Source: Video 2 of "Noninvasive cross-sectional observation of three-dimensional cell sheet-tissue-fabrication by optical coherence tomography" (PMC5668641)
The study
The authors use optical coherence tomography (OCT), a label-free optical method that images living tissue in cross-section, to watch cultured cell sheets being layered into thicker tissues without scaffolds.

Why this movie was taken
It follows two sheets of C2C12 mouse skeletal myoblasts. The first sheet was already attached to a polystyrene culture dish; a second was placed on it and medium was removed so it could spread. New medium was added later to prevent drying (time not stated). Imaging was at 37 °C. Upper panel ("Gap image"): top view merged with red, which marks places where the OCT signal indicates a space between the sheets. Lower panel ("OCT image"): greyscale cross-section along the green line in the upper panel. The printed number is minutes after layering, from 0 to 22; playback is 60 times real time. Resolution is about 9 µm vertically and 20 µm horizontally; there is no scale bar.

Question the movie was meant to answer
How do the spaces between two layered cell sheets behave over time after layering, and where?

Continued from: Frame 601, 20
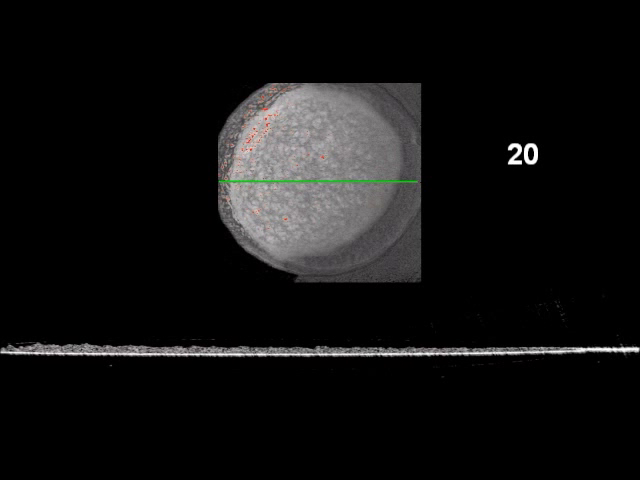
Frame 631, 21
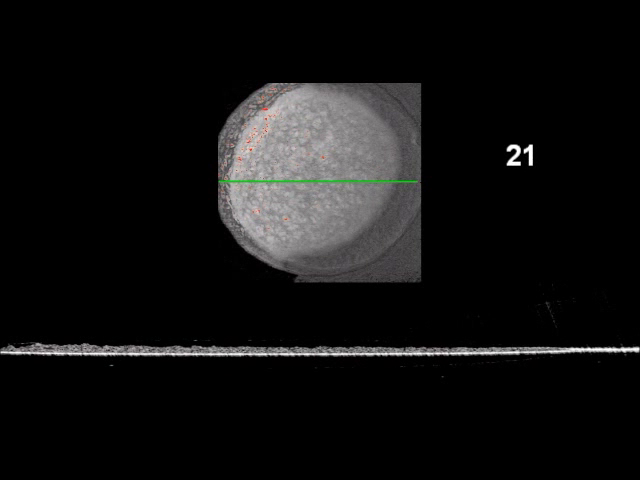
The two myoblast layers remain joined after another minute under medium, and the small gap flecks are now declining. Those along the outer rim of the first-attached half and in the ring beyond it are clearly fewer, together falling by about half, and the clearest interior ones stay in the same places without enlarging or linking. No dark layer opens in cross-section. The rise a minute ago was therefore not the start of sustained seepage.

Because the clearest interior flecks recur at fixed sites, they are probably real local features, such as tiny medium-filled pockets or weakly scattering spots within the cell layers, not random noise. If they are pockets, the tissue around them is resisting their spread, as expected if integrins have bound retained matrix there. With capillary pressing probably gone over the flooded area, each minute of stable contact makes adhesion there more likely, though slow fluid entry or bonds too weak to survive handling cannot be excluded. The late-attaching end still shows the raised, bright dish line of tissue without liquid above it, so its contact remains untested.

The upper sheet stays cobbled, so its cells show no clear flattening or remodelling.

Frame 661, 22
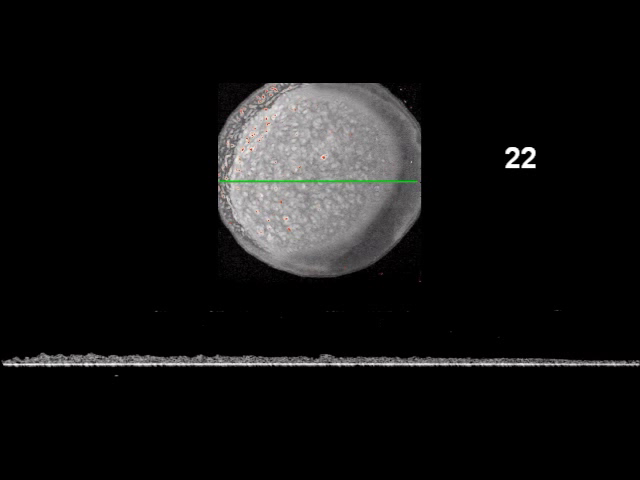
The two myoblast layers stay together as medium now covers the last exposed part of the tissue. The addition at minute 19 had flooded most of the sheet but left the late-attaching end bare. There, the dish line in cross-section, raised and very bright a minute ago, is now level and dimmer, as expected when liquid replaces air above it, and the bare dish beyond the sheet disappears. More medium has probably been added or has spread.

Most of the bilayer has therefore held for about three minutes without an air surface pressing it, whereas the late-attaching end is only now being tested. No continuous dark layer opens. Gap flecks along the first-attached half's outer rim are fewer, while a few interior ones persist at their sites or appear. These could be tiny medium-filled pockets, or altered contrast under liquid.

The tissue at the late-attaching end is distinct from the dish again but remains as thin as before flooding, so drying or compaction there is not quickly undone; elsewhere the stack has at most thickened slightly, so rehydration brings little swelling. Retained matrix bound by integrins probably helps resist separation, but slow seepage cannot be excluded within minutes.

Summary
C2C12 sheets stack without a scaffold when medium between them leaves and their cell and matrix surfaces can touch. At 0 min a space lay under most of the upper sheet, bridged by contact islands mainly in one half. By 1–7 min the margin had seated, the upper surface had flattened and closure had slowed, while the stack kept nearly the same height. From 9 min the stack thinned steadily, contacts multiplied across the interior, and by 13 min the connected space had broken into pockets. The late-attaching half cleared first, by about 15 min. By 17–18 min only remnants survived near the outer rim of the first-attached half, and the stack was little more than half its starting height. This speed and pattern fit drainage, evaporation and capillary suction better than myoblast migration. A single NIH3T3 sheet on bare plastic, in the study's companion movie, clears its space over a similar 16–18 min. Integrins binding retained matrix could then secure the contact, though OCT cannot show it. Medium added at 19 min covered most of the tissue, which became cobbled, and reached the late-attaching end by 22 min, with no broad gap reopening.

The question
The movie answers where and when clearly for this one pair of sheets, but explains why only partly. The space starts nearly continuous (0), disappears first along much of the margin (7), breaks into isolated pockets (13), and lasts longest near the outer rim of the half that touched first (17). Closure is therefore uneven and is not a single inward front: later, it sweeps from the late-attaching half toward the first-attached half. Sparse flecks remain at 22 min, some in the ring beyond the bright rim, probably outside the overlap. Spaces below about 9 µm could be missed, drying could reduce gap contrast, and about three minutes under fresh medium is too brief to prove adhesion. In other work, layered cardiac sheets still had spaces at 15 min that were hardly detectable by 30 min [PMC5343287], and stem-cell sheets needed at least 30 min to adhere histologically to heart tissue [PMC4596823].

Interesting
1. The half with the earliest contacts closed last, and the bumps seen after rewetting lie largely where its early islands stood. Thick clusters or wrinkles may prop the sheet up around deeper pockets. The order is clear; the cause is moderately likely. Map sheet thickness and height before layering, then compare patterned high spots with flat sheets.

2. Isolated pockets kept shrinking after visible channels broke (13–18 min). Medium may leave through the upper myoblast layer or through unresolved films. Shrinkage is fairly certain, the route uncertain. Trap a fluorescent dextran between sheets, follow it by confocal microscopy, and compare humid with dry air.

3. The stack stayed thin after rewetting, most of all at the late-attaching end, where thinning was earliest. Cells there may be compacted or damaged by drying; original thickness differences could also contribute. The lack of recovery over 19–22 min is clear, the explanation tentative. Use viability and actin staining, vary the rewetting time, and image for hours.

